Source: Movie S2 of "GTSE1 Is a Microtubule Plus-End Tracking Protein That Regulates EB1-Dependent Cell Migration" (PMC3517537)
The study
The authors tag GTSE1 with GFP and film it in living cultured cells to learn where it is and how it behaves, then test what it does in the cell. Earlier antibody stainings of fixed cells had placed GTSE1 on interphase microtubule networks.

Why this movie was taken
It is part of the basic description of GTSE1 in live cells, here in a second cell type besides human U2OS cells. The cells are mouse embryonic stem cells (line R1/E) stably expressing GTSE1-GFP from a bacterial artificial chromosome carrying the GTSE1 gene with a C-terminal GFP tag. No drug or RNAi treatment is given. There is one greyscale panel, and brightness reports GTSE1-GFP; microtubules, DNA and cell edges have no marker of their own. Live cells were imaged at 37 °C on a Deltavision system with a 60x or 100x objective. There are 31 frames, about 1 s apart, and the printed clock runs from 0 to 29.88 s. Scale bar 10 µm.

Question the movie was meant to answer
Where in the cell is GTSE1-GFP found, and does its pattern change over time?

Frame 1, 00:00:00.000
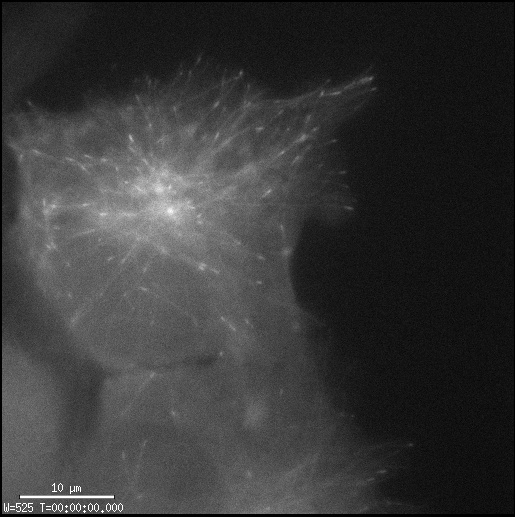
In these mouse embryonic stem cells, GTSE1 seems to occupy part of an interphase microtubule array. Such arrays normally have minus ends gathered near the centrosome and plus ends reaching outward, where they grow by adding tubulin, pause, and shrink back within seconds to minutes. In other cells, proteins such as EB1 bind the freshly added tubulin at growing ends and recruit partners, producing short comets that vanish when growth stops.

Here GTSE1-GFP forms streaks about a micrometre long, mostly pointing along radii from a bright perinuclear or central region and extending into the protrusions at the free edge. Fainter lines run between some of them, probably weaker binding along the microtubule lattice, and a diffuse haze suggests a soluble pool. Two bright foci roughly 3 µm apart probably mark centrosomes, though no centrosome marker confirms this; their spacing could fit a cell that has duplicated its centrosome. No spindle is visible, so the cell is most likely in interphase. The neighbouring cell below also has streaks toward its edge.

A single frame cannot separate growing tips from stationary patches or carried vesicles. One-second sampling can: tip-tracking predicts steady, mainly outward movement, with streaks appearing and disappearing, whereas motor cargo would often reverse or travel both ways.

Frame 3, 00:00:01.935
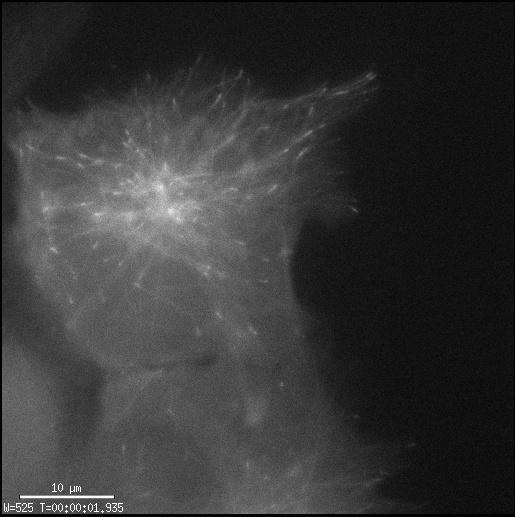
GTSE1-GFP is travelling with moving points on the microtubule array, and most of them behave like growing plus ends. Over about two seconds, many streaks advance by roughly 0.6 to 1.1 µm away from the two central foci, each along its own line. Those heading into the protrusion and those running toward the opposite edge both keep their direction through every step. That is about 0.3 to 0.55 µm/s, close to microtubule growth rates measured in other mammalian cells at 37 °C.

This favours tip-tracking over stationary patches. Single-direction cargo is not yet excluded. The two foci barely move, as expected of centres from which microtubules grow.

Not every tip follows the radial plan. Below the foci, one streak moves mostly sideways and another moves inward, each by less than 1 µm. These are probably ends of curved or non-centrosomal microtubules growing in other directions, although reversing cargo could look the same over so short a time.

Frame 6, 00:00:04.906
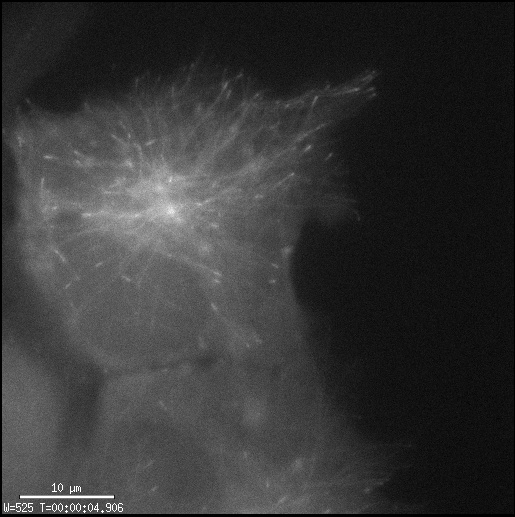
Plus ends continue to grow and carry GTSE1-GFP with them. Streaks heading from the centre toward the opposite edge advance another 1.2 to 1.4 µm in three seconds, about 0.4 µm/s, in fairly even steps and without visible reversals; many other tips are somewhat slower, near 0.3 µm/s.

Some tips follow the cell margin. In the small side protrusion, a streak that had been heading straight out bends where it reaches the rim and runs on along it, covering about 1 µm, so the cortex probably deflects its microtubule without stopping it. Along the edge on the other side of the foci, one pair of streaks moves apart in opposite directions, probably on microtubules bent along the cortex.

Below the foci, one streak keeps moving sideways and another moves steadily inward by a further 1 µm without reversing. Curved or non-centrosomal microtubules are therefore likelier there than reversing cargo.

Signal is also lost. The streak on the rim dims to less than half while still moving at about 0.35 µm/s, so its fading does not mark an arrest of growth; leaving the focal plane as it bends, or a smaller GTSE1 cap, would explain it better.

The upper focus fades while the lower stays bright. A slight focus change or fewer tips emerging there could explain this, so its identity as a centrosome remains uncertain.

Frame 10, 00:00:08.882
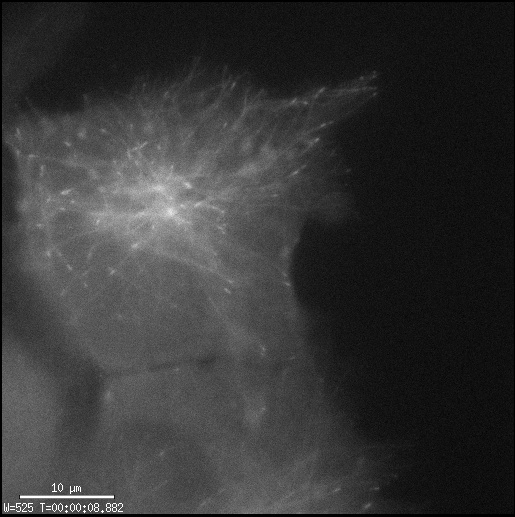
The microtubule array keeps renewing its growing ends, with new tips appearing near the centre as older ones reach the edge. Short GTSE1-GFP streaks emerge beside both foci, including a bright one next to the upper focus. That focus therefore probably still organises microtubules, which makes a loss of tip production a weaker explanation for its earlier fading.

Two neighbouring streaks beyond the foci advance in parallel by about 1.7 µm in four seconds, while one on the opposite side moves a similar distance to the margin. Growth at roughly 0.4 µm/s is thus similar in different directions. The sideways-moving streak below the foci also covers about 1.6 µm without reversing, making bidirectional cargo less likely.

The bright line running from the lower focus toward the far side fades within two or three seconds. GTSE1 binding there was probably transient, or several closely spaced tips dispersed, though depolymerisation or a microtubule leaving focus could look the same.

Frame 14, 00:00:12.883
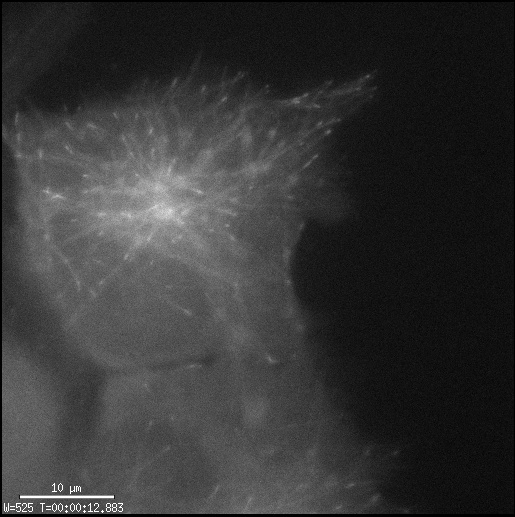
Successive microtubule tips are growing out along shared routes, so the array keeps its layout while its ends turn over. On the path leading down from the lower focus toward the near margin, one GTSE1-GFP streak advances about 1.5 µm in four seconds while another emerges behind it. This suggests bundled or closely aligned microtubules. Fresh streaks also appear along the line that had faded beside the lower focus, which favours dispersal of earlier tips over loss of that route.

The bright streak that emerged beside the upper focus has moved outward about 1.4 µm and dimmed, fitting growth from a centre there. Both foci now look more diffuse, possibly from a small focus shift.

Near the lower cell border, one tip arrives and its streak becomes hooked, as if the microtubule were deflected by the cortex. Another streak becomes prominent over the dim round area, probably the nucleus, so its microtubule likely passes above or below it.

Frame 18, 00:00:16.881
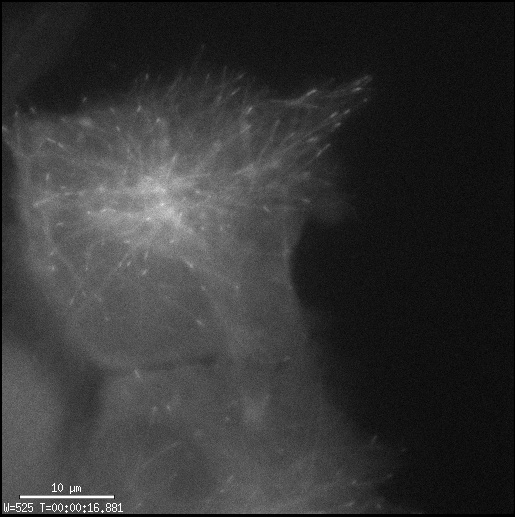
Growing microtubule ends are being steered by the cell border as they elongate. The GTSE1-GFP streak that had hooked at the lower border now runs along it for about 1.5 µm, dimming as it goes, which strengthens the idea that its tip was deflected there and kept growing. On the opposite side of the cell, two neighbouring streaks separate: one continues about 2 µm toward the edge, while the other follows the margin for about 1.5 µm.

Near the probable nucleus, an inward-pointing streak appears to turn sharply and then move outward. Its microtubule may have met the nuclear surface or another filament, although crossing tips could mimic a turn. The streak over the nucleus keeps its course at roughly 0.4 µm/s.

Successive tips file into the large protrusion, and new ones leave the lower focus. Beside the nucleus, one faint spot moves less than about 0.3 µm in four seconds. It sits where one of the two parallel outgoing streaks seen earlier had arrived and slowed, so it is more likely a paused microtubule tip than a vesicle or a fixed lattice patch. GTSE1 is weak there while the tip waits, almost lost at first, but does not disappear completely.

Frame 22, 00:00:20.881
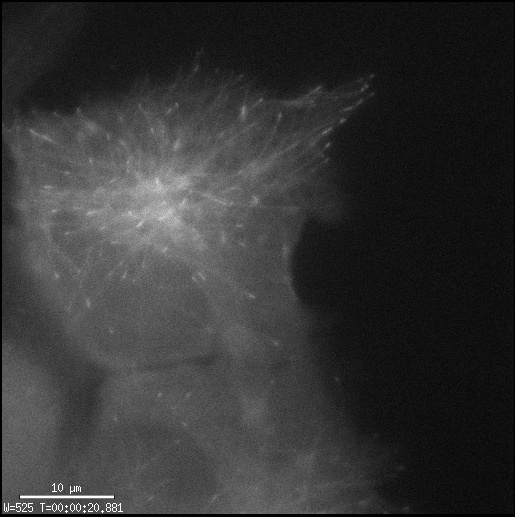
The array remains in a dynamic steady state: microtubule tips keep growing away from a centre that stays in place. Beside the nucleus, the spot that had seemed still sets off again along the same route and advances about 1.8 µm in four seconds, brightening into an elongated streak as it goes. It can be followed from one frame to the next, so it was a paused tip that resumed growth, and its recovery of GTSE1 on restarting supports binding that depends on growth. A streak leaving the upper focus moves outward about 1.5 µm and brightens, supporting microtubule production there. On the side of the foci facing the indented edge, a line roughly 3 µm long appears as its leading end advances; closely spaced tips on a bundle, or a long GTSE1-coated stretch, could produce it.

The streak crossing over the nucleus fades, through growth arrest or loss of focus. In the cell below, two streaks head toward the shared border, so similar growth occurs there. Tips still file into the protrusion without an obvious build-up of GTSE1 at its end, consistent with release once growth stops, though release itself is not resolved.

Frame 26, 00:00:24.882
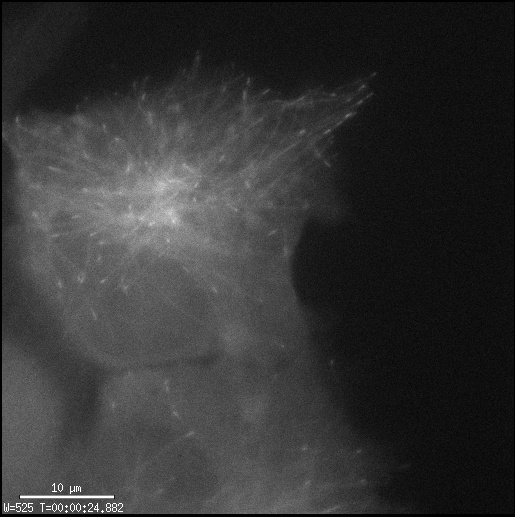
Microtubule tips are also growing across the radial array, in tracks too steady for wandering particles. To the side of the foci facing the indented edge, one GTSE1-GFP streak moves almost perpendicular to its neighbours by about 1.8 µm in four seconds without reversing, probably on a curved or non-centrosomal microtubule. The 3 µm line seen nearby advances at its front for about two seconds, then breaks up and fades. This favours transient tips on a bundle over a stable GTSE1 coat, though part of it may have left focus.

At the edge of the probable nucleus, two outgoing streaks converge into a V, suggesting that their microtubules meet or cross there, while another passes at about 0.5 µm/s. The lower focus sharpens but stays in place, as a centrosome would. In the cell below, several streaks advance 1.3 to 1.9 µm, including one along its free margin, strengthening the case that GTSE1 tracks tips there too.

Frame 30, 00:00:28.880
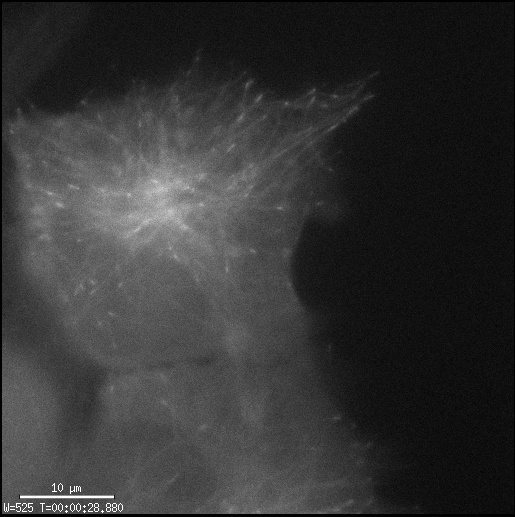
The array ends the half minute as it began, with growing ends turning over and no net relocation of GTSE1. In the lower cell, two GTSE1-GFP streaks advance about 1.4 and 1.8 µm toward the shared border in four seconds, 0.35 to 0.45 µm/s. In the upper cell, one streak heads toward the free edge at a similar rate, while another slides steadily past the nucleus.

The V at the edge of the nucleus closes into a single streak, moves on outward by roughly 1 µm and then fades almost completely, so the two microtubules may have run close together briefly or only one tip stayed in view. A little farther toward the cell border, several other streaks draw into a loose cluster: two are growing outward while a third crosses in a different direction. Each keeps its own course, so this is probably a crossing of separate microtubules rather than a bundle.

From the lower focus, a line several micrometres long extends obliquely toward the nuclear side, with shorter streaks leaving on the other flank. Closely spaced tips on a bundle fit best, but lattice GTSE1 could contribute. The focus itself blurs without shifting, as focus drift would cause.

In the large protrusion, continuous lines show through more clearly, but about as many separate streaks remain on them as before. Tips therefore still reach the protrusion, with lattice binding or a slight loss of sharpness making the lines more obvious.

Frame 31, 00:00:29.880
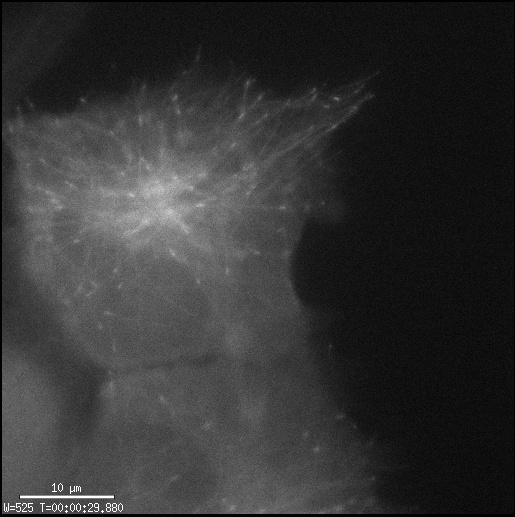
The same tips grow on by one more step, so the half minute closes with GTSE1 still riding growing ends. Over this second, most moving streaks advance about 0.2 to 0.4 µm, mainly outward. The fastest, including one heading toward the indented edge, cover roughly 0.5 µm. A few bright spots near the foci and beside the nucleus hardly move, perhaps paused tips or ends growing partly along the viewing axis.

A few streaks between the foci and the upper free edge look crisper than a second before. They lie too far from the centre to be new growth in one second, so a small change of focus is the likelier reason. In the loose cluster between the nucleus and the cell border, the streaks are again separate and each continues on its own line, which supports microtubules crossing in projection.

Discrete spots stand out in the protrusion, so tips are still growing there or pausing near its end. The overall pattern supports plus-end tracking, although no EB1 marker confirms it.

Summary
In this mouse embryonic stem cell, microtubules radiate from a perinuclear centre, and GTSE1-GFP appears to ride their growing ends. At 0 s, short streaks lie along radii from two bright foci and extend into the protrusions, with fainter lines and a diffuse pool. From 0 to 4.9 s, most streaks advance outward without reversing, as growing plus ends would. Throughout the movie, moving streaks typically travel at about 0.3 µm/s (mostly 0.2 to 0.4 µm/s), roughly three quarters of them outward and about one in ten or fewer inward. By 8.9 s, new streaks emerge beside the foci as others reach the edge, and by 12.9 s successive tips follow shared routes. Some tips are deflected along the cell border and continue while dimming, first in the small side protrusion (1.9 to 4.9 s) and again at the lower border (12.9 to 16.9 s). One tip beside the nucleus stalls and dims at about 12 to 17 s, then brightens as it sets off again by 20.9 s. From 16.9 to 29.9 s, ends keep turning over while the centre stays in place, and the neighbouring cell shows similar movement. GTSE1 probably binds most while an end grows and much less when growth stops, so the pattern persists although its parts are replaced. Some fading and sharpening reflects focus shifts, so individual losses cannot all be read as growth arrest.

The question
GTSE1-GFP is found mainly in short streaks at moving points on a radial array, around two perinuclear foci, more weakly along lines that are probably microtubule lattice, and in a diffuse pool. Its pattern changes within seconds as streaks move, appear and fade, but its overall distribution does not change over 30 s. The movie answers clearly for pattern and motion: 0 s shows the distribution, 0 to 4.9 s the outward movement, 8.9 to 16.9 s renewal and deflection, and 29.9 s persistence. On its own it answers only partly for molecular location, because microtubules and EB1 are unmarked and mitosis is not sampled. Companion movies of U2OS cells from the same study support plus-end tracking: GTSE1-GFP lies at the ends of labelled microtubules and more faintly along them, control-RNAi streaks also move at about 0.3 µm/s, and after EB1 RNAi nearly all moving streaks are gone while lines and bright centres remain. EB1 dependence was not tested in these stem cells.

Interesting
First, two GTSE1-rich foci about 3 µm apart sit at the array's centre, best seen at 0 s. They could be a duplicated centrosome, with GTSE1 bound there or merely crowded on emerging tips. Confidence is moderate for an organising centre and low for direct binding. A centrin or pericentrin marker, followed by nocodazole, would test this.

Second, tips repeatedly follow the same routes, especially into the large protrusion from 16.9 to 29.9 s. Microtubules may be bundled there, supporting directed growth or transport. Confidence is moderate for shared routes and low for bundling or function. Tubulin labelling with super-resolution imaging would resolve single filaments.

Third, some tips turn at the border and keep growing along it (1.9 to 4.9 s in the side protrusion, 12.9 to 16.9 s at the lower border). The cortex may guide them mechanically or through linker proteins. Confidence is moderate for turning and low for mechanism. Imaging tubulin with a membrane marker, with and without cortical linkers such as CLASP or ACF7, could separate these.

